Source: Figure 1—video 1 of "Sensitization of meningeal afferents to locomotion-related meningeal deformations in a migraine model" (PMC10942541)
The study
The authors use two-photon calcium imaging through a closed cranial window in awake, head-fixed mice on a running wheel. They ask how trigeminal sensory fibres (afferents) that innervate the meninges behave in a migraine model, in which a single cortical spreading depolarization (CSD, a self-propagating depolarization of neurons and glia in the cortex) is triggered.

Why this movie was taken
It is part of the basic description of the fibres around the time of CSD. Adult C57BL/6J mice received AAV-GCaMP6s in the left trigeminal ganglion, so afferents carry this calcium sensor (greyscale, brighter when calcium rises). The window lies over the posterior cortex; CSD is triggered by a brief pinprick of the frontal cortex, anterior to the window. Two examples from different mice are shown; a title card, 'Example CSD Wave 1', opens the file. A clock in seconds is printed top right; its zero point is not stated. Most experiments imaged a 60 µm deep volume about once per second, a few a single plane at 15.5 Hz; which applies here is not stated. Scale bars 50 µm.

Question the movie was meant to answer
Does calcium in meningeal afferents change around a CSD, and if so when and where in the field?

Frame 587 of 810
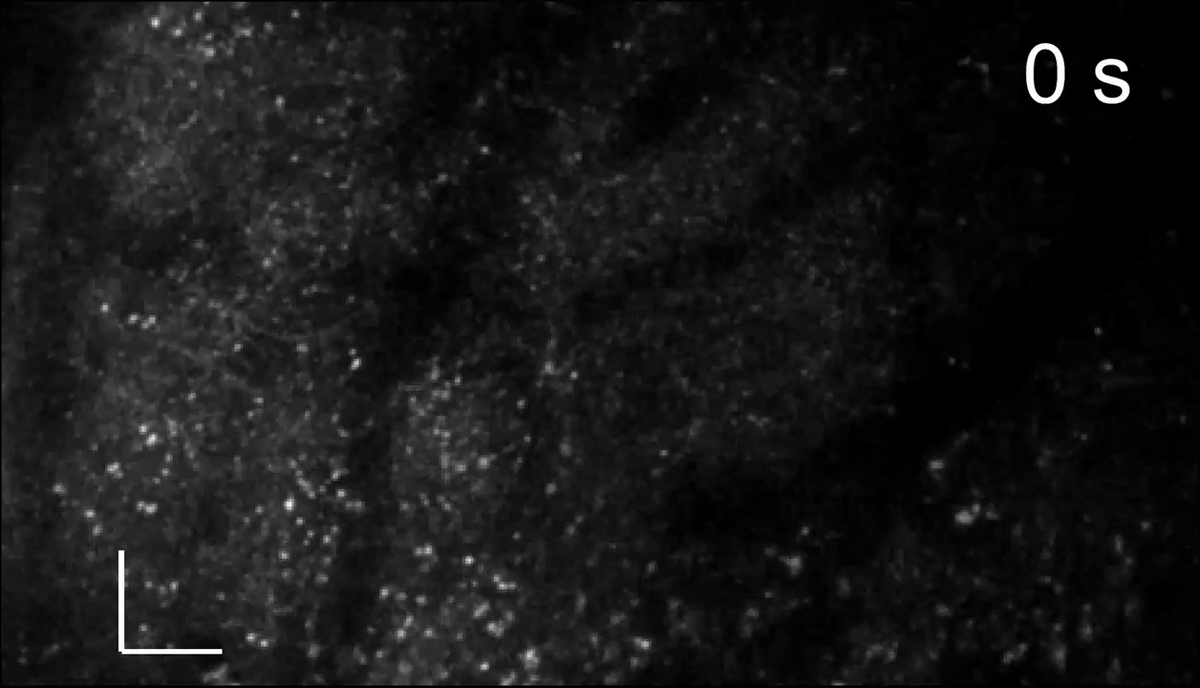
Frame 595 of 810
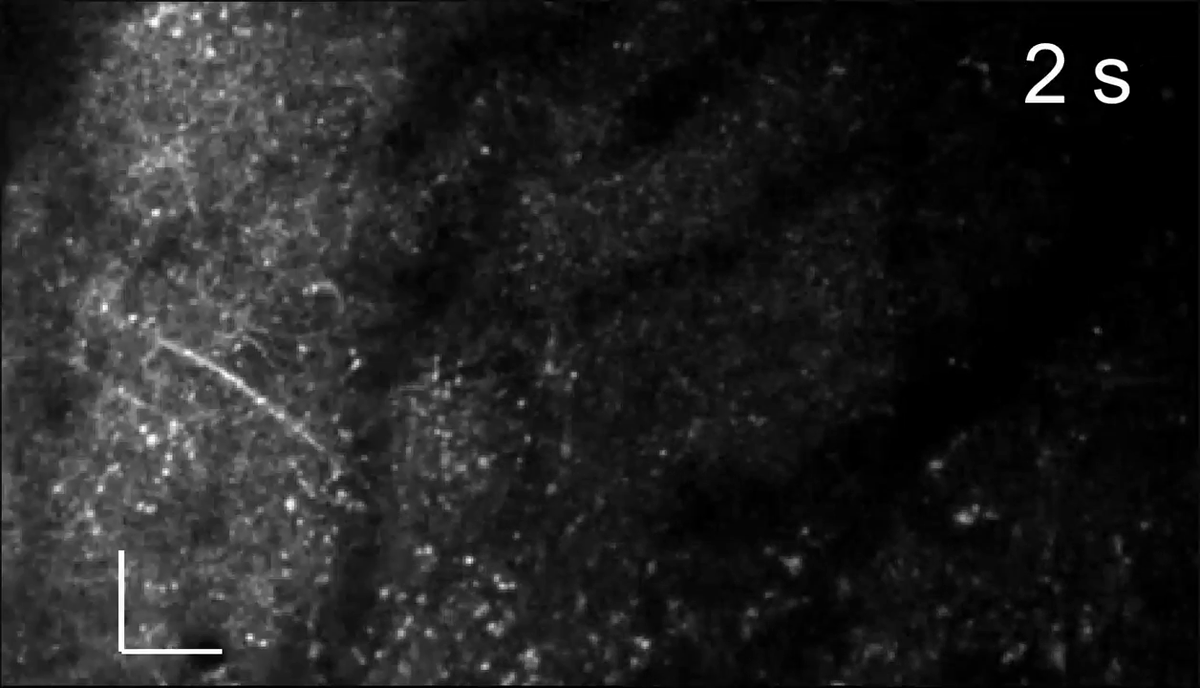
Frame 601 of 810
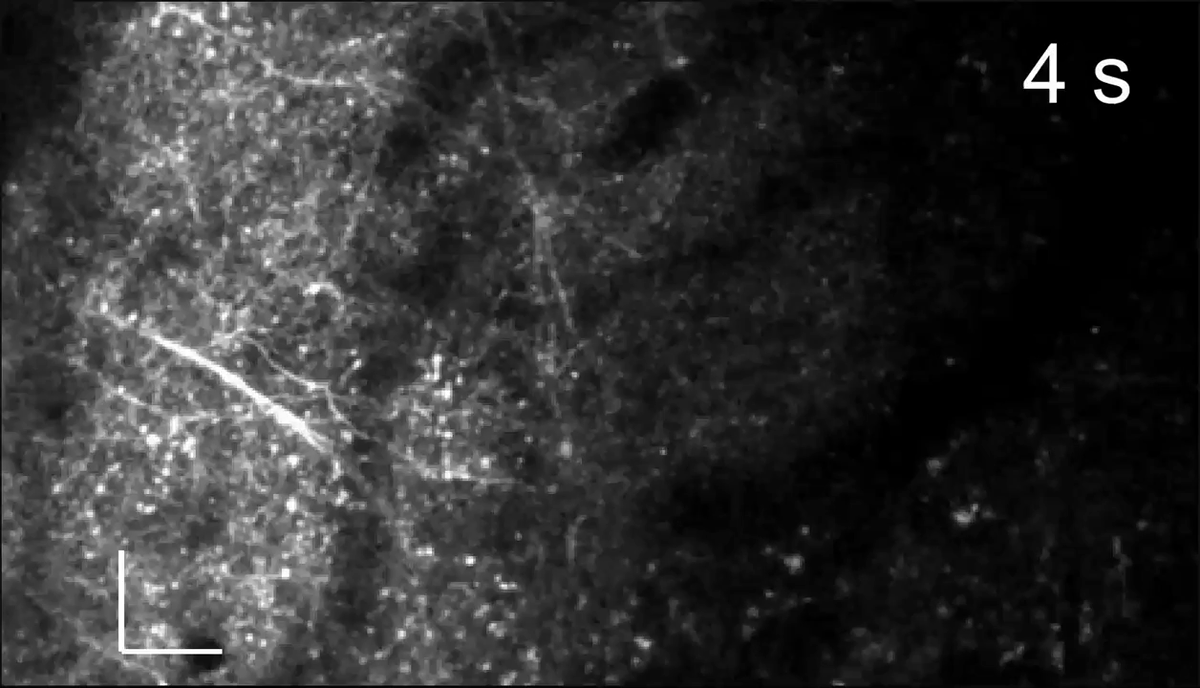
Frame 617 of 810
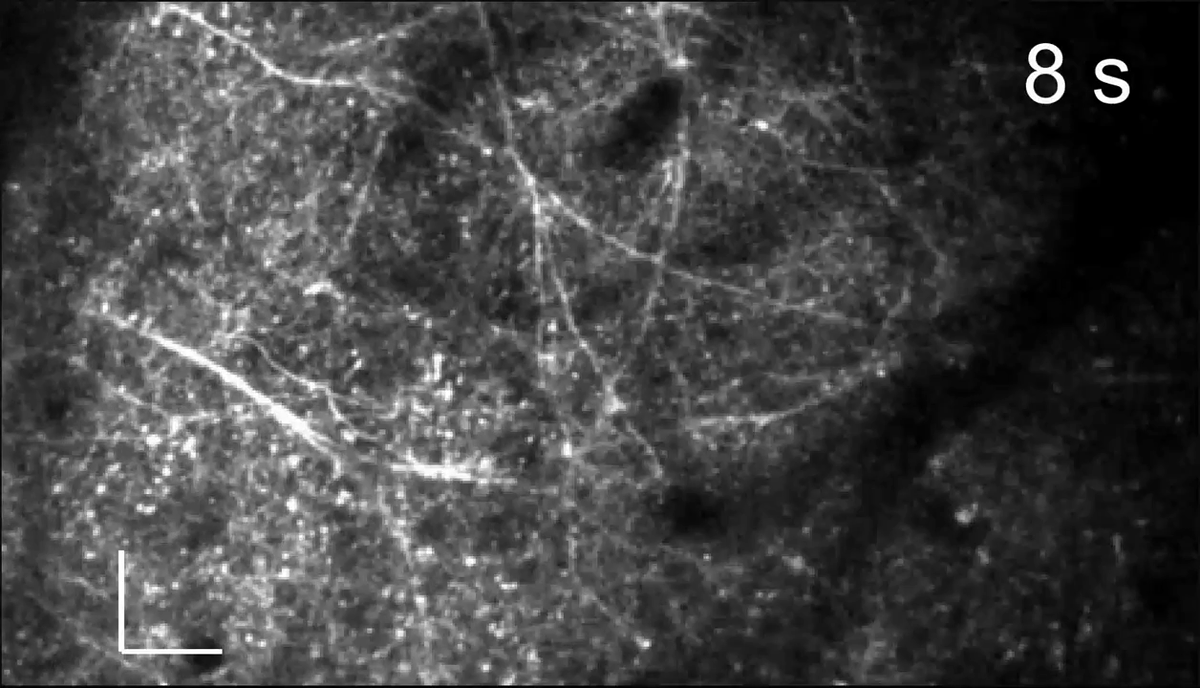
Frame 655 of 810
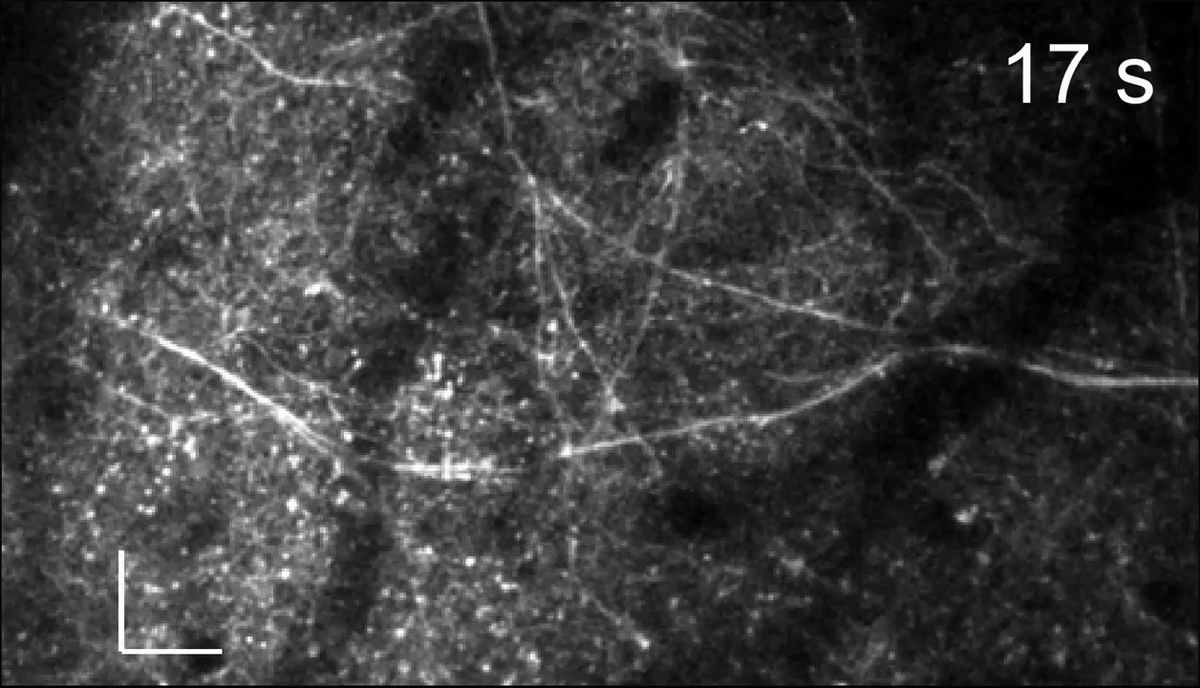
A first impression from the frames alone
A vessel-like dark band closes behind the front and reopens abruptly. Seen: the lower part of the band is clear before the wave and at 2 s, nearly matches its flanks at 8 s, begins to return at 14 s, and is sharp again by 17 s while neighbouring haze hardly dims. Established: vessel constriction and tissue deformation accompany CSD. Inference: a surface vessel probably narrowed and then refilled, or tissue moved over it. The closing starts after axons beside it are already lit, so it is unlikely to be what first triggered them, but it could add a mechanical component to the sustained phase.

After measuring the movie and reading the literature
A surface vessel briefly pales behind the wave
In one mouse, a few seconds after the calcium wave passes, a dark vessel-shaped stripe nearly vanishes for about six seconds and then returns; this probably shows a surface artery briefly constricting, though blood and vessel width were not measured.

In the second mouse a dark, curved, vessel-like band about 28 um wide crosses the field roughly perpendicular to the travelling calcium wave. Tissue on both sides lights up first, at about 3 s. The band then loses most of its contrast: its brightness relative to the flanks goes from 0.47 to 0.87 at 8 s, is still 0.77 at 12 s, and falls to 0.57 at 14 s and 0.50 by 15-17 s. Strips to either side do not change this way. All 12 of 12 segments along the band take part, and a side branch follows 2-4 s later. The movie has one new image per 2 s, so 'abrupt' means one or two samples. The observation is real, though the return is mostly complete at 14 s.

It is not general. Of six dark features in this field two respond clearly and one weakly; the first mouse shows no clear repeat. There are no other movies. This is one event in one animal.

The cause is inferred, because no dye marks the blood. Drift near the band is under about 1 um and flank texture is steady across the return. Haze is excluded: fine structure appears within the band and fades. It is the same pattern dimmed to about 0.6, as is the mean, evenly over bright and dim pixels. That fits a non-fluorescent vessel masking fibres less when it holds less blood. A true, short calcium rise in those fibres would scale the same way, and is disfavoured mainly because the fall is faster than in any other fibre seen and faster than expected of GCaMP6s.

Early arterial constriction is the likeliest cause, about 60%. Awake mice show one after CSD, and the source paper used brief pial constriction then dilation to verify CSD. Measurements against it: width is nearly constant while depth falls, no dilation follows by 56 s, and half of the dark features do not respond. A vein flattened by swollen cortex remains possible.

The suggested mechanical contribution to the sustained response is not supported: the brightest structures beside the band show no step when it fades or returns, and the paper reports that deformation explains few acute responses.

What is left is modest: a known vascular response in a movie made for another purpose, and a caution that signals of fibres along a vessel may be masked. Vessel shadowing itself is known in cortex. A plasma dye with a calcium-insensitive label would settle it.

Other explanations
1. Passive flattening of a vein or thin-walled vessel by swollen cortex, about 12%. For: depth falls while width is kept; no later dilation. Against: it ends while the tissue wave is still on; venules reported unresponsive.
2. Short calcium transient limited to fibres on the vessel, about 12%. For: same structures brighten and dim, which scaling cannot tell from masking. Against: mean and structure fall about 40% in two samples over the full band width, whereas other fibres decay over 20-30 s; GCaMP6s is slow (established knowledge). Static granules could decide, but only two lie in the band and they did not rise and fall clearly.
3. Z-shift or in-plane motion, about 8%. Against: nearby in-plane shifts at or below 1.6 px (0.8 um) with no step at 12-14 s; flank fine structure correlates 0.95-0.97 between 12 and 14 s. For: axial movement of the vessel alone, or regional deformation, is not excluded; the lower right region shifts up to about 2 px at 4-8 s.
4. Added haze or scattered light, about 3%. Against: fine-structure covariance in the band rises from 77 to 203-208 and falls to 86 while flanks stay flat.
5. Display or saturation artefact, under 1%: pixels at or above 250 are under 0.5%.
Blood oxygenation versus volume cannot be separated.

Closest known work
Nearest: PMC10942541 (source, opened). Same preparation; pial constriction then dilation called typical. Different: example constricted at 35 s, visible narrowing, then dilation.
PMC6594042 Rosic et al. (opened): awake mice, early arteriolar constriction with endfoot swelling, peak within seconds and 19 s long. Same sequence; different: penetrating arterioles 50-120 um deep, plasma dye, lasting dilation.
PMC8037646 (opened): arteriolar constriction coincides with the SD astrocyte calcium wave in anaesthetised mice, then dilation; venules unresponsive.
PMC12119086 (opened): hemodynamic occlusion in two-photon imaging, with putative vessel shadows at locomotion onset; same masking idea, no CSD or meningeal fibres in the passages read.
PMC13171100 (opened): CSD verified by deformation and/or pial vasoconstriction.
PMC9065921 (opened): review; cortical vasoconstriction after CSD said not to contribute to meningeal nociception.
Left as new: only the details of this one case (a fade in depth at near-constant width, earlier than the paper's example, delayed in a branch) and the possible masking of meningeal fibre signals during CSD.

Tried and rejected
Additive haze: rejected by fine structure. In-plane drift: too small near the band. Concentric narrowing: fits prefer constant width, so geometry is unresolved. Static granules as masking markers: only two in the band, inconclusive. Narrowing of the oval: none, 46-52 px. Branch continuation, round spot, right-hand diagonal: no transient; the diagonal has a near-zero baseline and axons crossing it. First mouse: no clear event at five positions. Late dilation: none. Step in neighbouring fibres: none. Quintile test for masking: even dimming, but does not separate masking from a calcium fall.

